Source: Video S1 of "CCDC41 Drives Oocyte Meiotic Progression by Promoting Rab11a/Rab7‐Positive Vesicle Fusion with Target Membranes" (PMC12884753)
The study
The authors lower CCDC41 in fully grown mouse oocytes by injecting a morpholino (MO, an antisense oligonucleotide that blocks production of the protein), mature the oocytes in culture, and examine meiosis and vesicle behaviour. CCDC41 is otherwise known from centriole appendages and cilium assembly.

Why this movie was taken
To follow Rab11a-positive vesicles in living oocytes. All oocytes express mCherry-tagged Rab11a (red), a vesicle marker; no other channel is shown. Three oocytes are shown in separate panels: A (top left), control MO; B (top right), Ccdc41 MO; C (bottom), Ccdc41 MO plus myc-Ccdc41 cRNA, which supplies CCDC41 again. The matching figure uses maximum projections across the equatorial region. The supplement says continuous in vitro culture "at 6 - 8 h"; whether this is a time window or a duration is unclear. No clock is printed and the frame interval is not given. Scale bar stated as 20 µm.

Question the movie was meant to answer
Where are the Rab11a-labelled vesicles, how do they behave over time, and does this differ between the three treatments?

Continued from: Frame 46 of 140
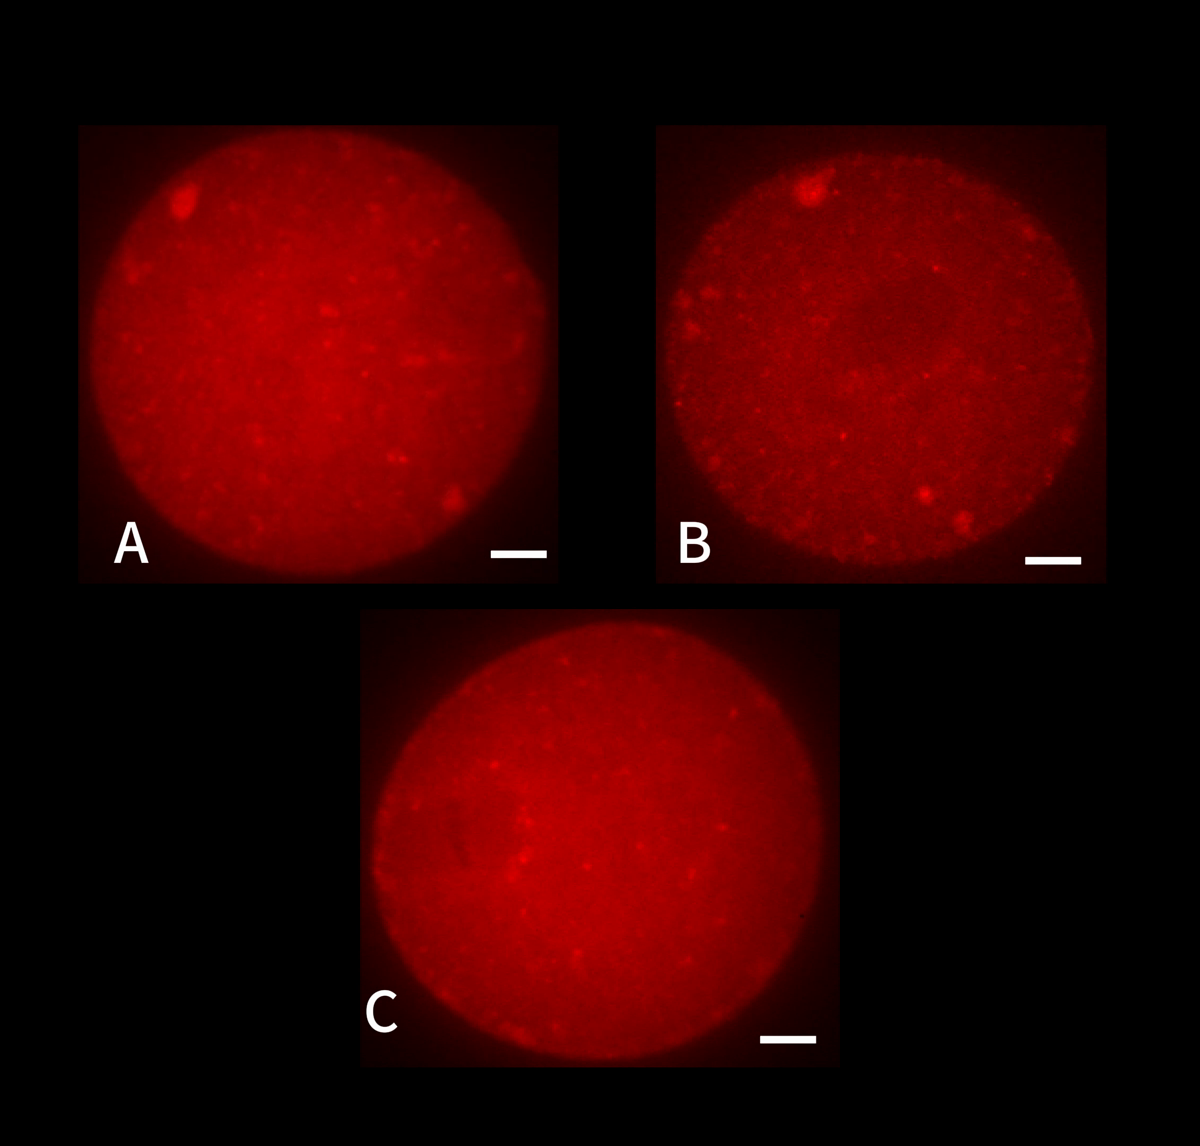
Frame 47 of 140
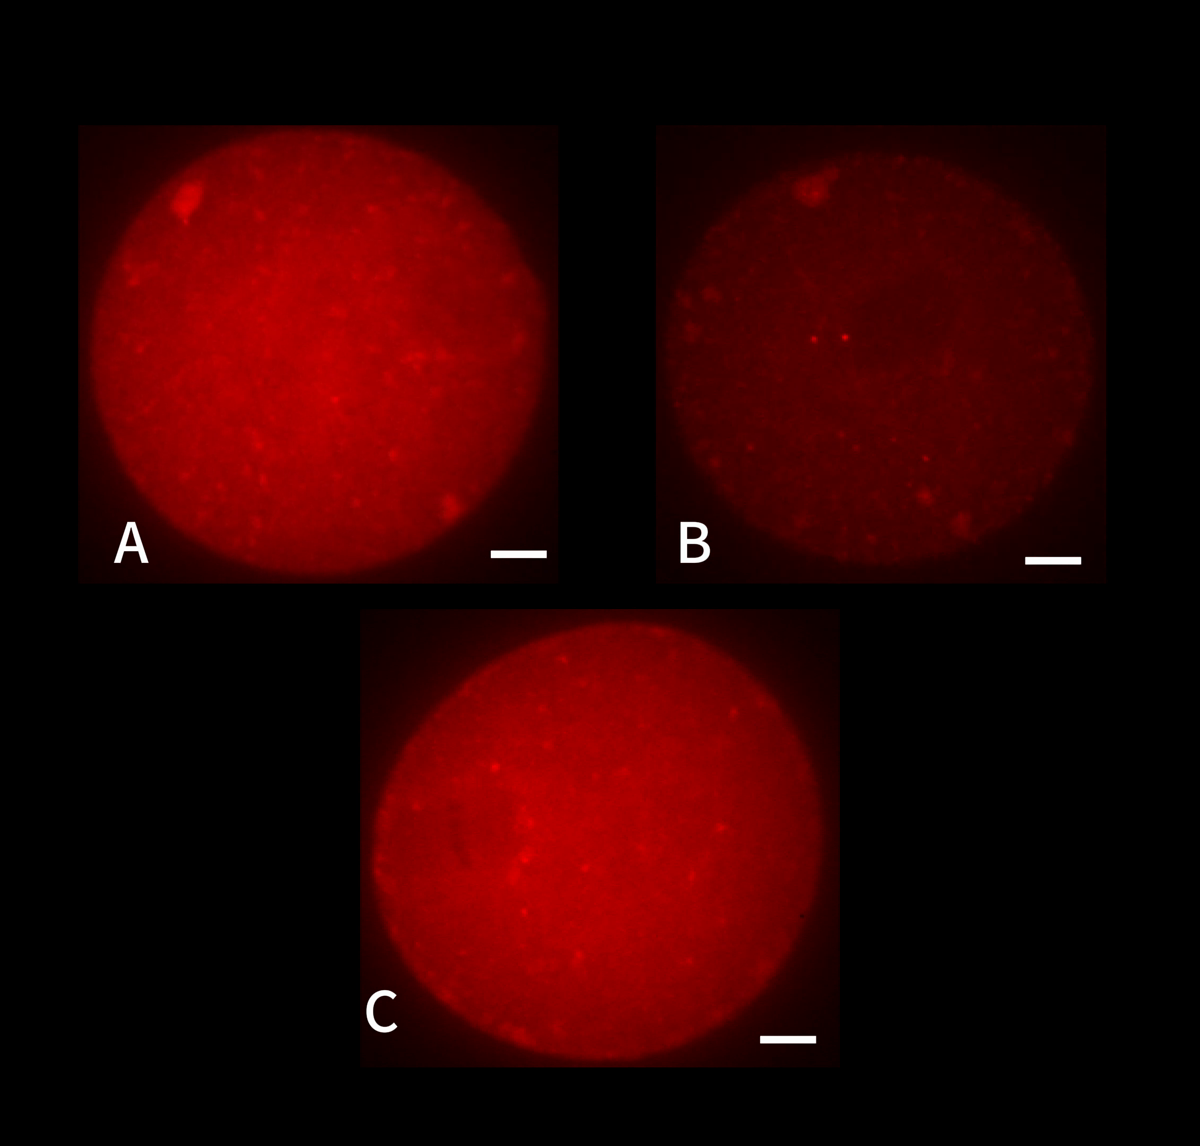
The knockdown oocyte's small Rab11a vesicles change position or depth within a single frame, while its larger bodies stay put. Two compact, bright puncta appear side by side near the central Rab11a-poor region, as the sharp punctum on the opposite border disappears. That ends the vesicle track I proposed earlier: the new pair could have run in, drifted into focus or arisen from a cluster, and no path between them is visible. A weaker interior punctum holds its position, so not all vesicles move together, which argues against a whole-cell shift. The pair may also explain the dimming, if the display rescales to the brightest vesicles; Rab11a loss is not indicated.

The control also replaces interior puncta, and its largest cortical body becomes tapered inward, probably as vesicles rearrange or join. The rescue keeps most bright puncta in place, and its dark bar persists, modestly supporting aligned chromosomes. No Rab11a-poor region migrates.

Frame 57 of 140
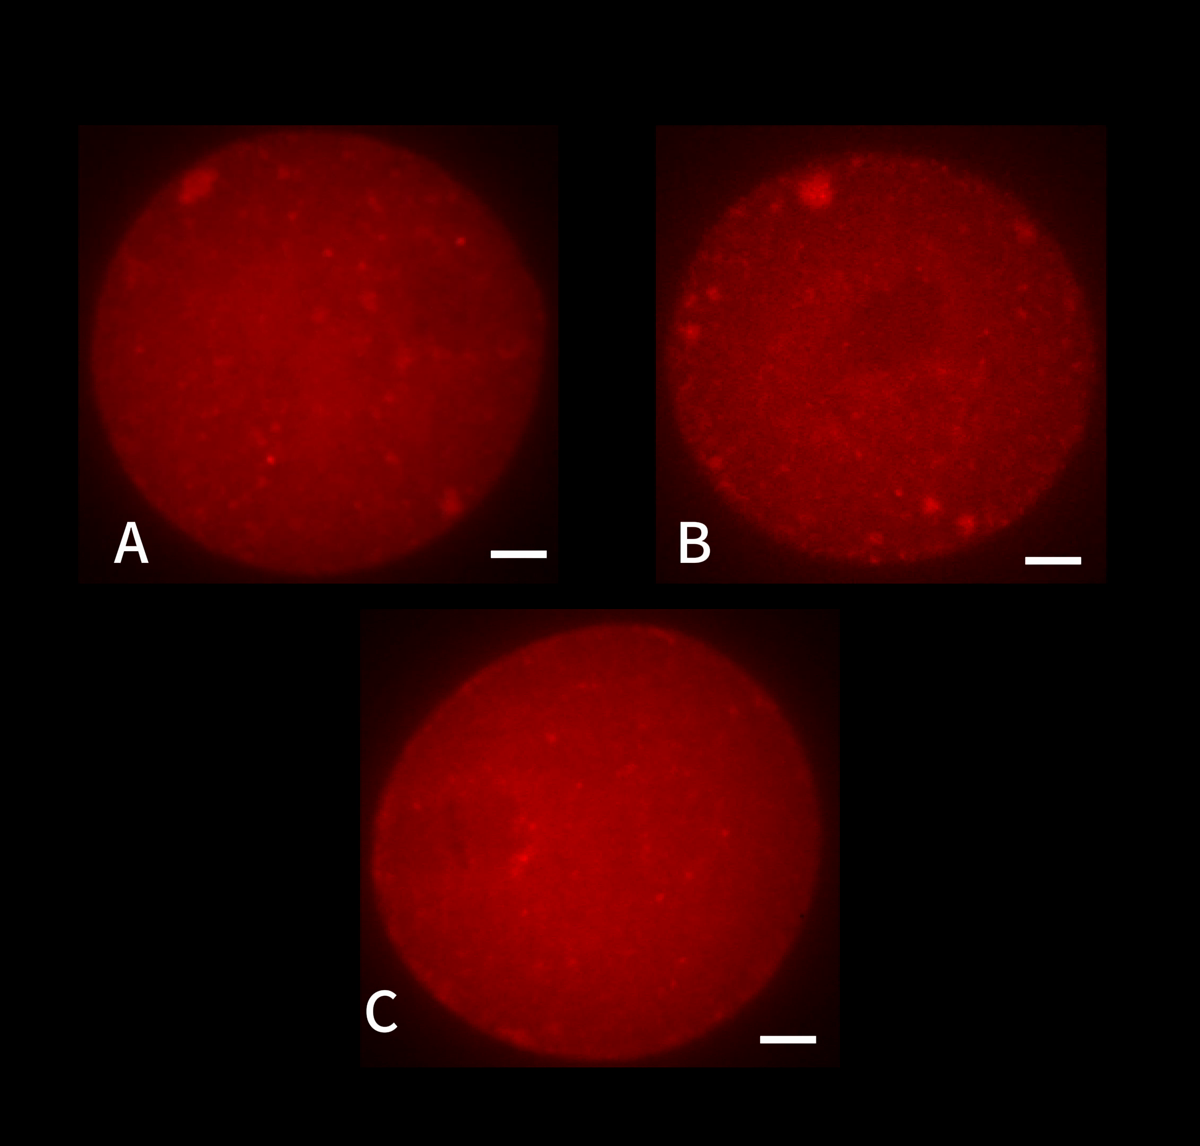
Small Rab11a vesicles near the knockdown's central Rab11a-poor region come together, hold still and vanish. The two puncta of the side-by-side pair close the gap between them until they almost touch, and a single punctum then sits close by, barely shifting between neighbouring frames before it is lost. They may have clustered or fused, although one could simply have left focus. A later punctum on the opposite side also holds its place and is then lost. Brief tethering or pauses between motor-driven runs would fit, as would passage through focus, and no path toward the cortex is visible. The whole panel brightens once these intense puncta are gone, and the control dims as sharp ones appear, which strengthens the case for display rescaling rather than changing Rab11a levels.

The control's largest body loses its inward taper and shifts slightly along the cortex, probably while its vesicles rearrange. The rescue also replaces several interior puncta, so its steadiness is only relative, but vesicles persist at the inward edge of its Rab11a-poor region, suggesting retention or continual resupply beside the presumed spindle pole. Its dark bar remains, though fainter. The knockdown's region stays central, and none of the three migrates.

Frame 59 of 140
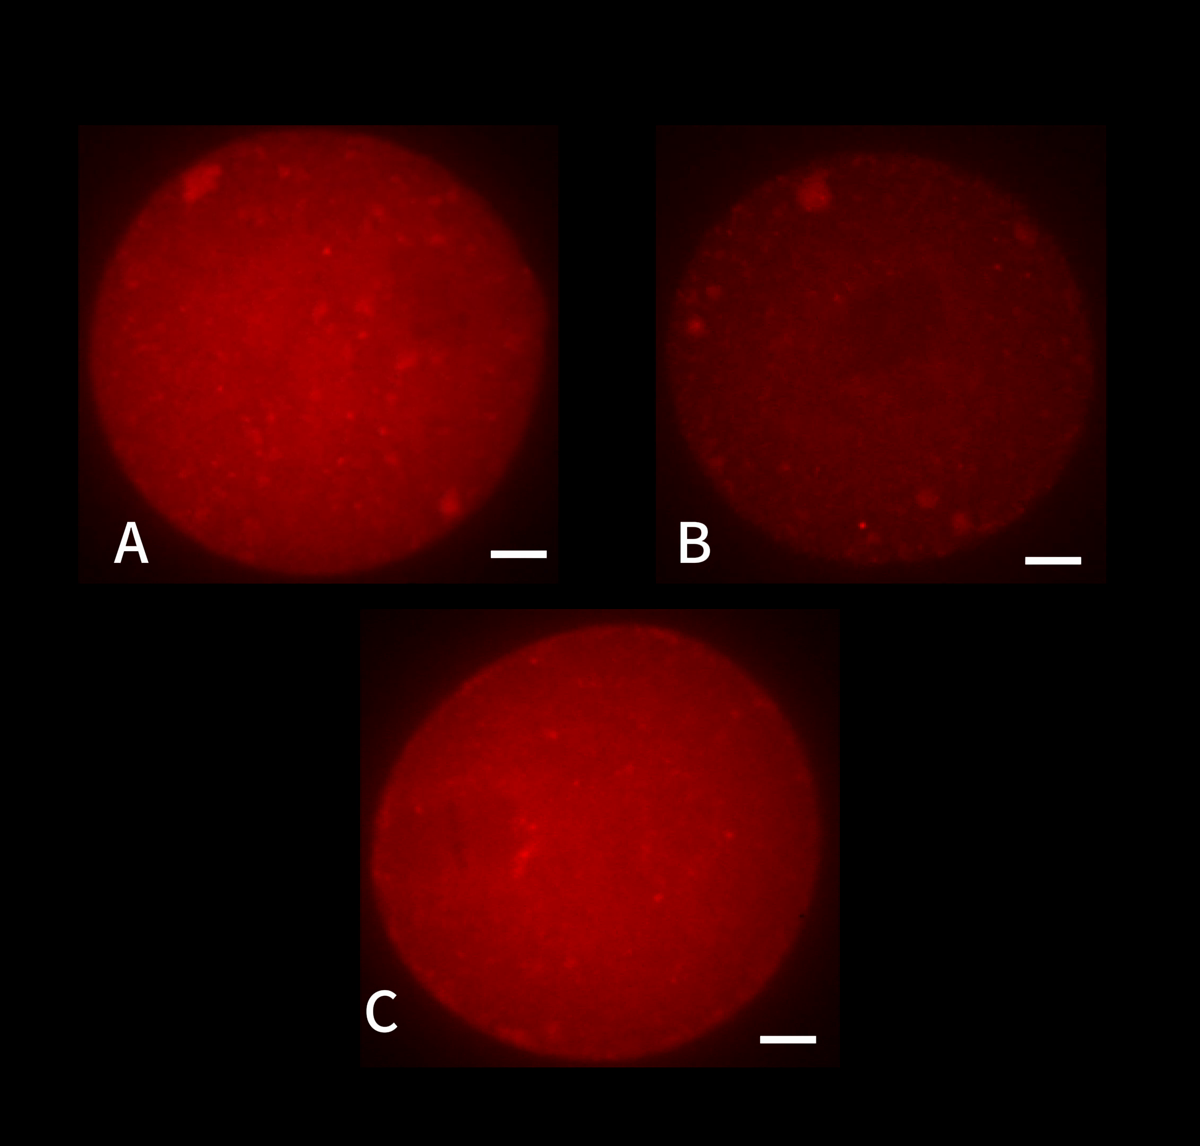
The knockdown oocyte holds some small Rab11a vesicles in place while others come and go, so without normal CCDC41 vesicles still differ in how tethered they are. One punctum beside the central Rab11a-poor region and another toward the cortex barely move over the last step. A much brighter one appears just inside the opposite cortex with no visible approach, so it could have run there or entered focus. Holding position is therefore not special to the presumed spindle. The dimming as this bright punctum appears again fits display rescaling, not Rab11a loss.

The rescue's vesicles at the inward edge of its Rab11a-poor region now form a short streak instead of a compact group, probably as they rearrange or spread along the presumed spindle pole; the dark bar persists. The control replaces most sharp puncta, and its row toward the cortex looks less continuous, so that alignment may be transient. No Rab11a-poor region migrates.

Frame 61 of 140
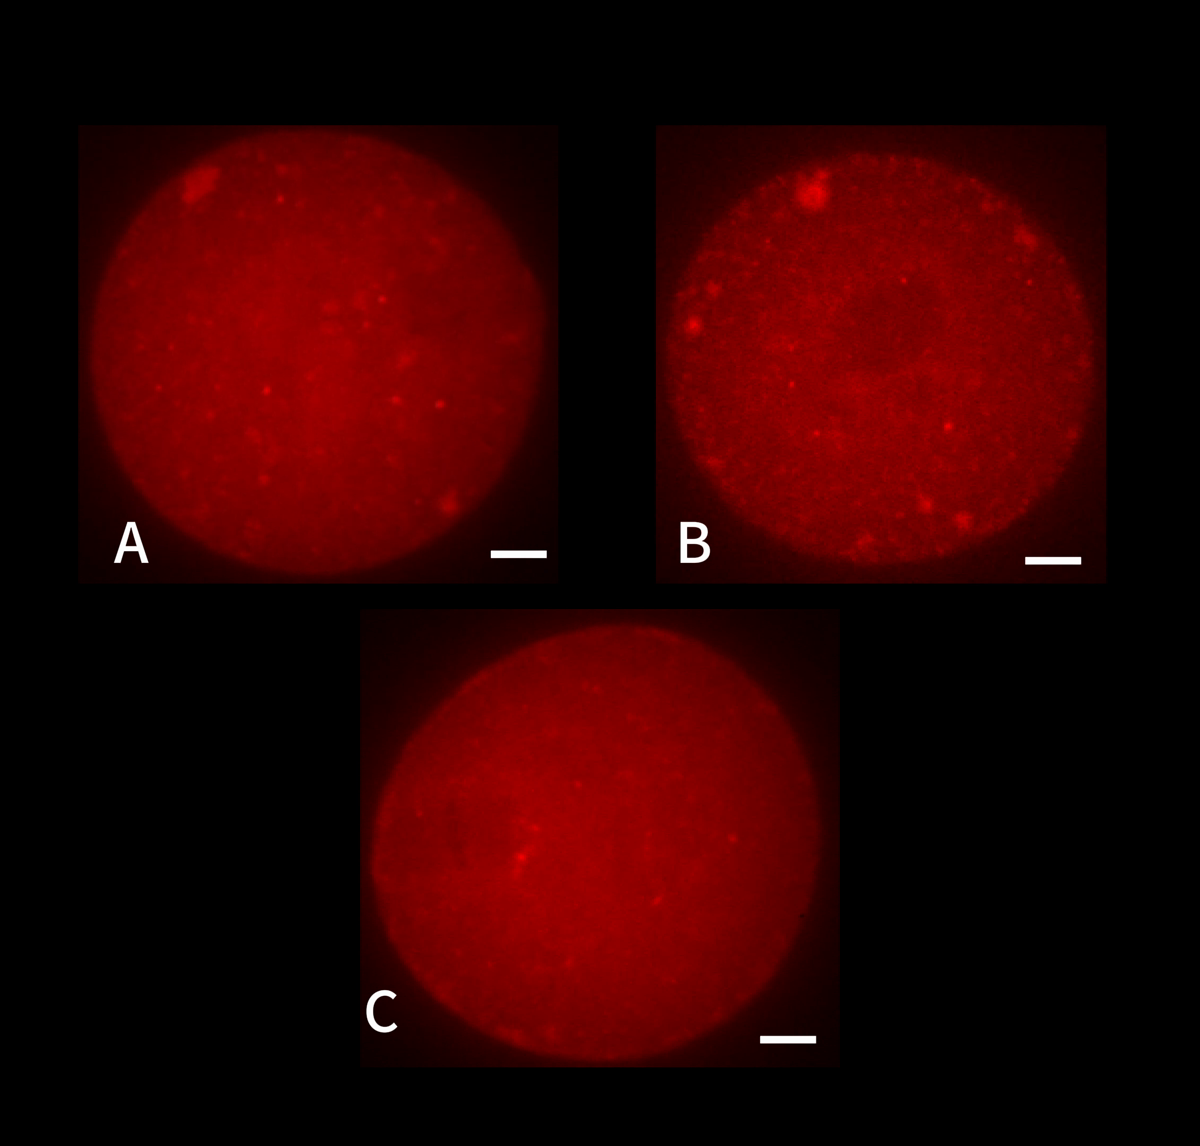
The control oocyte replaces nearly all of its sharp Rab11a puncta at the first step of this interval, so its vesicles remain highly mobile. Its image is then simply repeated, every vesicle and the haze included, so the last step says nothing about vesicles pausing. The rescue, by contrast, keeps most of its puncta from image to image, so the difference between a steady rescue and a fast-changing control stands, with a shorter recording interval in the rescue still a possible cause.

The knockdown loses its intense cortical punctum and gains several interior ones. One on the border of the central Rab11a-poor region may creep along that border. Two neighbouring larger bodies near the cortex change oppositely: the inner shrinks while the outer becomes brighter and more compact, so vesicle exchange or focus must contribute beyond display rescaling.

The rescue's vesicle streak draws into a brighter punctum with a short tail, probably reclustering beside the presumed spindle pole; the dark bar persists. No Rab11a-poor region migrates.

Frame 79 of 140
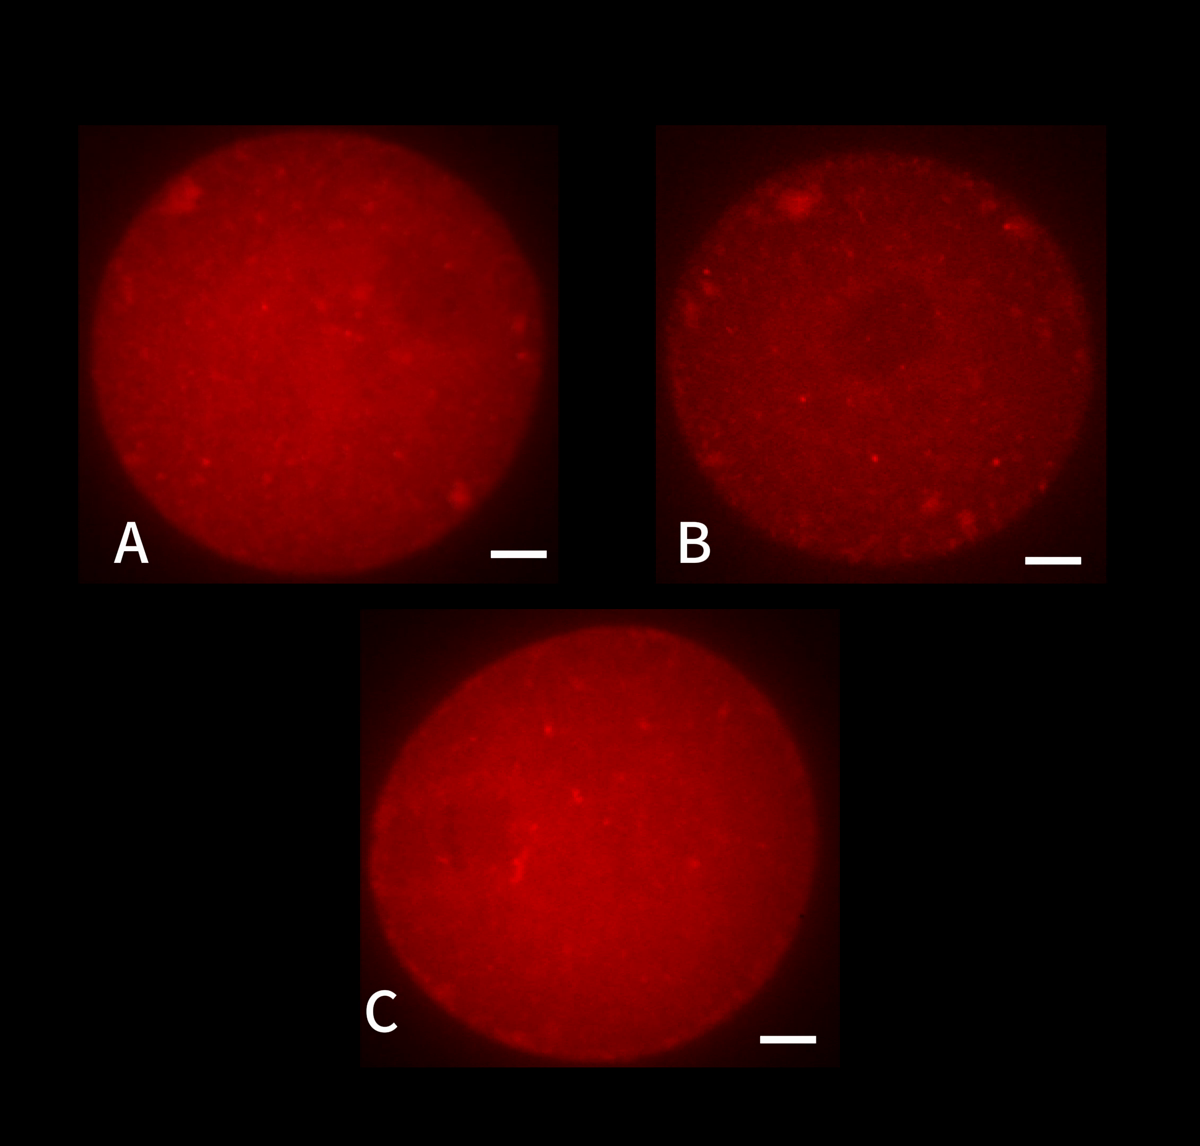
Rab11a vesicles now gather beside the Rab11a-poor region in the control. A loose group on its inward side settles at the border in the second half of the interval and holds there while small vesicles turn over around it, as expected if something beside the region captures or retains them. Two larger bodies on opposite sides of the control shift along the cortex in the same rotational sense, by about five degrees, so a slight turn of the cell or its cortex explains part of the movement I had put down to vesicle rearrangement. The largest also becomes more diffuse, probably from dispersal or defocus.

The knockdown's bodies do not shift together. The largest flattens along the cortex, and a compact one on its flank fades into a looser patch, suggesting local vesicle exchange without normal CCDC41. Its central Rab11a-poor region passes through a slightly oblique shape but continues its overall rounding: about two fifths of the cell's diameter long at first, it is now about a quarter. A spindle tilting toward the line of sight would fit, as would one that is shortening.

The rescue gains several bright puncta, one holding position through the latter half of the interval. Vesicles at the presumed inner spindle pole spread back into a streak; the dark bar is now less distinct. No Rab11a-poor region clearly migrates.

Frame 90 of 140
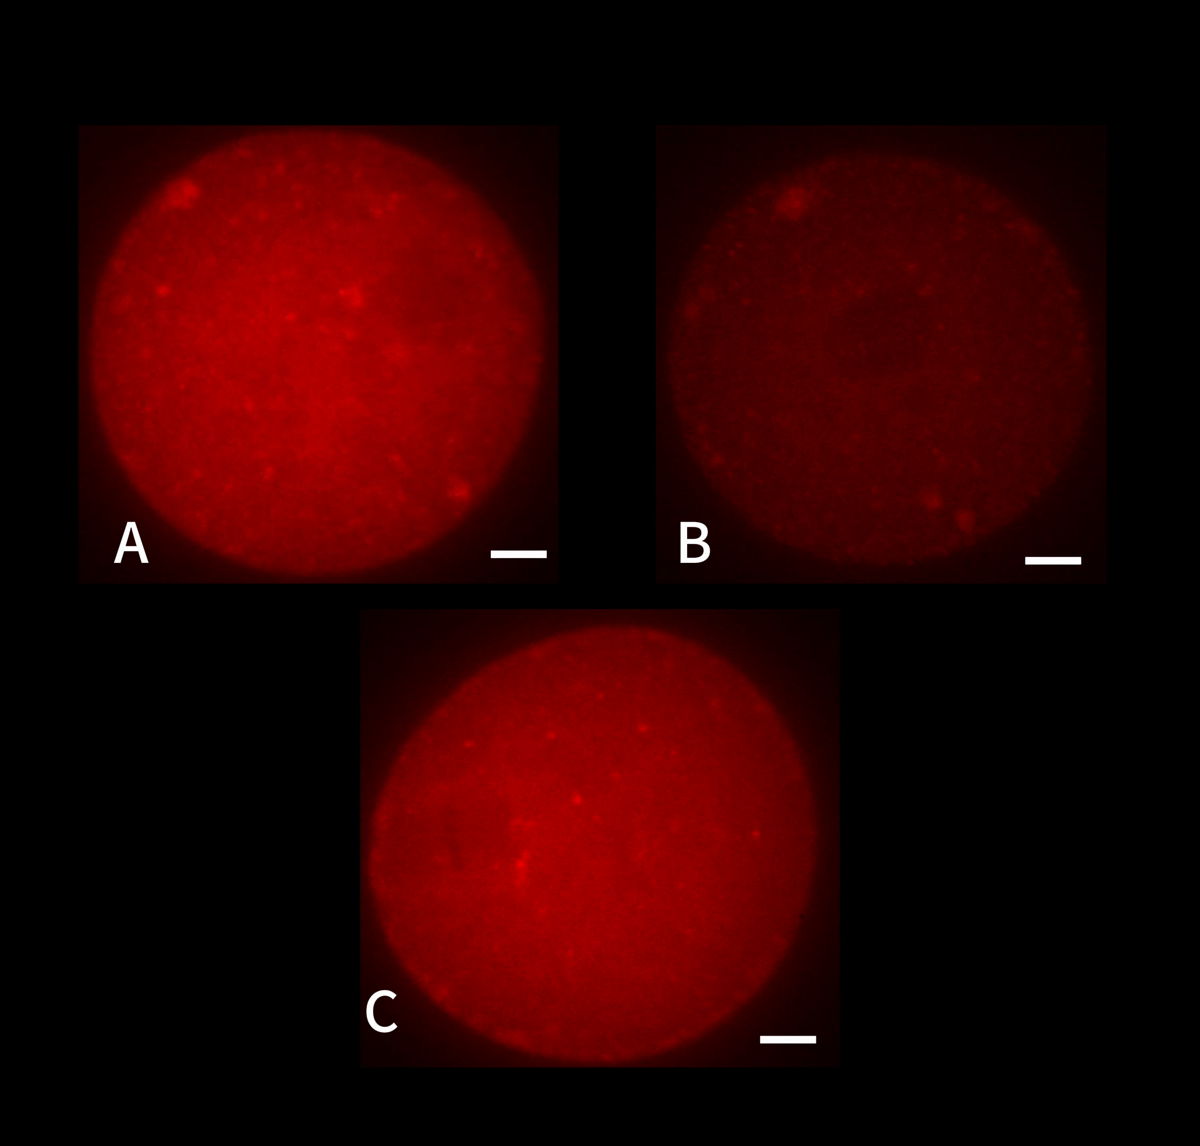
Rab11a vesicles stay gathered beside the presumed spindle in the control as well as the rescue. The control's cluster persists and grows more prominent at the inward border of the Rab11a-poor region while nearby puncta come and go, suggesting local retention or resupply. The control's largest cortical body becomes compact and distinct again, so its earlier loosening was reversible, through vesicle regrouping or refocusing.

In the knockdown, one punctum holds at the edge of the central region for a step and then fades, while others are replaced, so pausing and turnover continue without normal CCDC41. Vesicles touch this border too, but no comparable cluster lasts there. The final dimming comes without any intense punctum in view, which weakens my idea that display scaling follows the brightest vesicle; the simultaneous, cell-wide fall still argues against Rab11a loss.

The rescue keeps its vesicle streak and several puncta, and its dark bar is clearer again, modestly supporting aligned chromosomes. No Rab11a-poor region migrates.

